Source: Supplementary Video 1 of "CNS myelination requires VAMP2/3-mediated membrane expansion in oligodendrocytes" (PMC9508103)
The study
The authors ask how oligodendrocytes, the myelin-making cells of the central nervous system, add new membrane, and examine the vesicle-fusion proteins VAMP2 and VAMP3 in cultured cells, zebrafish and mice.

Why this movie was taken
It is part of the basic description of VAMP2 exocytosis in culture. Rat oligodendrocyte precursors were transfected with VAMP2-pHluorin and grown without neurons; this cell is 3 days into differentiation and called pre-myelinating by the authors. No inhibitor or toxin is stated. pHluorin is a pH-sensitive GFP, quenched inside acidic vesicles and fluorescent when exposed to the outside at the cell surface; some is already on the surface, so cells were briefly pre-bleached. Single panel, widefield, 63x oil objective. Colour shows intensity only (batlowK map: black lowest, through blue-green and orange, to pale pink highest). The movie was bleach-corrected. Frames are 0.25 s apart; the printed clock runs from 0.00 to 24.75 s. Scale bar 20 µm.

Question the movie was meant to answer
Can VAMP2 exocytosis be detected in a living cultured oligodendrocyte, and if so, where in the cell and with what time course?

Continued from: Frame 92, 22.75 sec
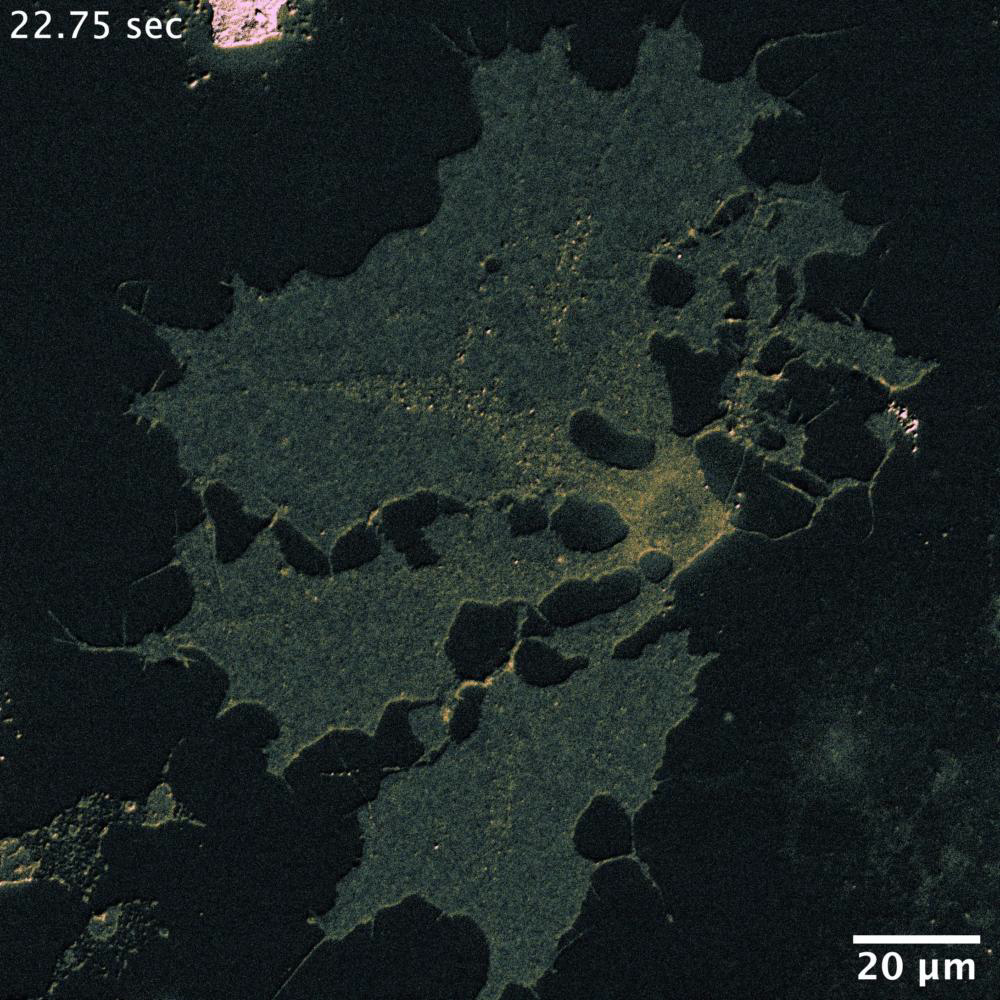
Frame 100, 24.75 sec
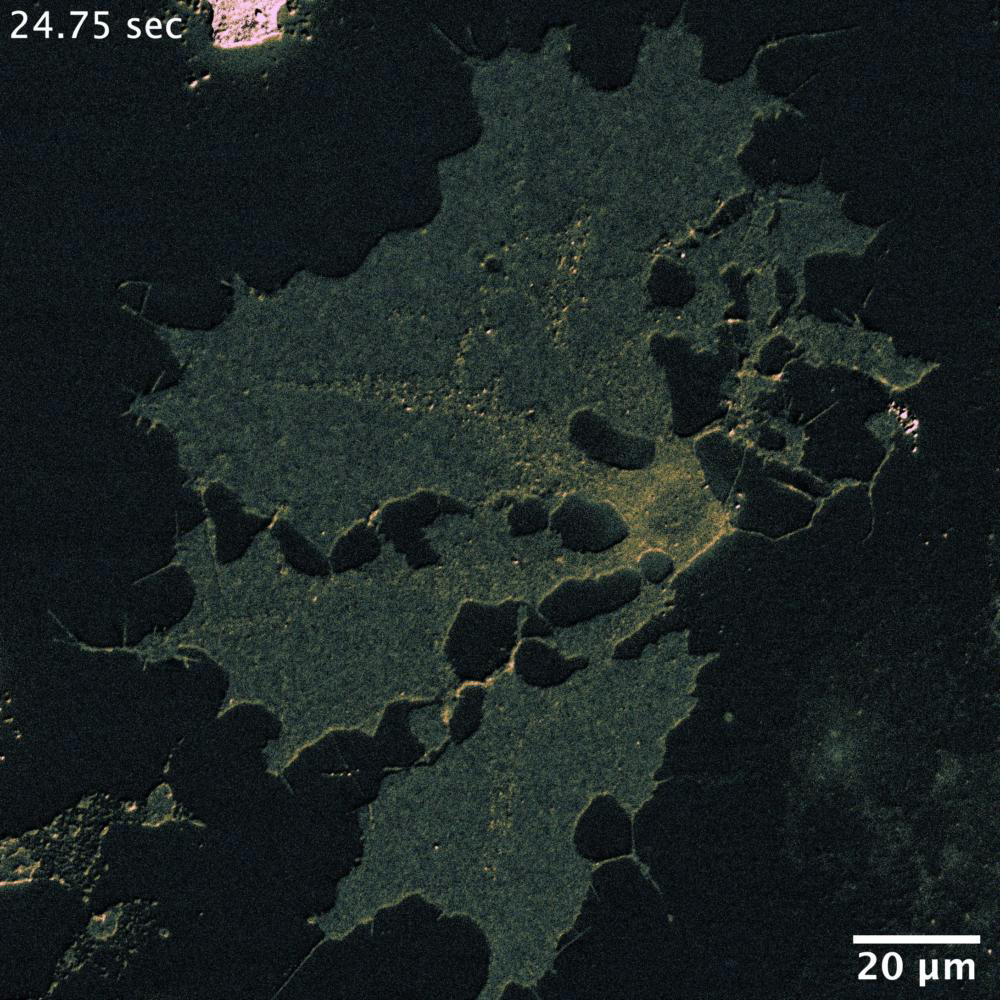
The oligodendrocyte adds one more fusion-like event before the end. At the outer end of one radiating row, VAMP2-pHluorin brightens abruptly at 23.75 s; by 24.00 s the bright point is gone and a diffuse patch surrounds the site, fading by 24.75 s. Like the 21.50 s flash, this is better explained by VAMP2 spreading from a fusion site than by a carrier passing, although neighbouring puncta make the patch harder to judge. Spots in the lower lobe, on the cell-body margin, on the strip below the cell body, above the round gap and in the central pair persist, as expected of retained clusters or near-neutral compartments. The row of puncta in the lower lobe was faintly visible at the start, so its clarity now is mainly refocusing.

Over the whole movie, fusion candidates rise within about a quarter to half a second and stay in place. Some disperse within half a second, others hold for two to three seconds and the rim spot for six. They lie from the cell body's neighbourhood to the far tip, suggesting scattered membrane delivery; a fusion block or surface acid quench would still be needed for proof. The unchanged outline means growth cannot be judged over 25 seconds.

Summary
This oligodendrocyte, grown without axons, spreads its membrane into flat sheets that need supply by vesicles. VAMP2 on a vesicle is expected to zipper with plasma-membrane SNARE partners; fusion would expose the quenched pHluorin to neutral medium, giving a spot that fades as VAMP2 disperses or is retrieved and reacidified. Against dim surface VAMP2, about fourteen isolated spots switched on in place, usually within 0.25 s. Some held for one to three seconds: in a radiating row (1.25 to 3 s), at the sheet margin by the row of gaps (1.75 to 3.5 s), between the cell body and that row (7.00 to 9.5 s), at the far tip (13.50 to 15.75 s) and beside the elongated gap (18.00 to 20.50 s). A spot on the round gap's rim lasted from 8.25 to 14 s. Others dimmed within half a second, and the clearest of these (19.25, 21.50 and 23.75 s) spread outward as they did so. Other puncta, including the central pair and the spot above the round gap, were present throughout, so they are probably surface clusters or near-neutral compartments. The outline did not measurably advance, as expected over 25 seconds.

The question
Yes, with limits. VAMP2-pHluorin events behave as exocytosis should: abrupt onset, fixed position, then decay. At 21.50 s one flashes on and by 21.75 s has become a diffuse patch reaching almost 2 µm, as VAMP2 diffusing in the plasma membrane would. They are scattered from the cell-body region to the distal tip, about 84 µm away. About fourteen events over roughly 10,000 µm² in 25 s is near 0.0035 per µm² per minute, similar to the VAMP3 rate in cultured rat oligodendrocytes, where tetanus toxin light chain nearly abolished events (PMC11190432). Here the count is approximate: focus drifts, weak events are missed and near-neutral endosomes can mimic some. One cell cannot give a preferred zone, and for the slower spots dispersal and reacidification cannot be separated.

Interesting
First, labelled puncta form rows radiating from the cell body, with a fainter row in the lower lobe from the start. These rows probably mark cytoplasmic channels carrying vesicles along microtubules. I am fairly sure of the pattern, unsure of the cause. Labelling microtubules, or depolymerising them with nocodazole, would test it.

Second, residence time differs: some spots disperse in half a second, others hold for two to three seconds and then vanish within half a second, and the rim spot lasted six. In neurons, receptors retained after fusion were linked to pores that close and reopen (PMC4217495). VAMP2 vesicles here might likewise either collapse fully or keep their identity for a while. Confidence is moderate for the two time courses, low for the cause. Bafilomycin, which blocks reacidification, should prolong the slow events if pores reclose; TIRF would show any spreading.

Third, one candidate lay at the outermost sheet tip, yet the tip did not advance. Membrane may be stored there, or balanced by endocytosis. Confidence is high for the event, low for its role. Mapping fusions and edge movement over hours, with and without tetanus toxin, would test this.

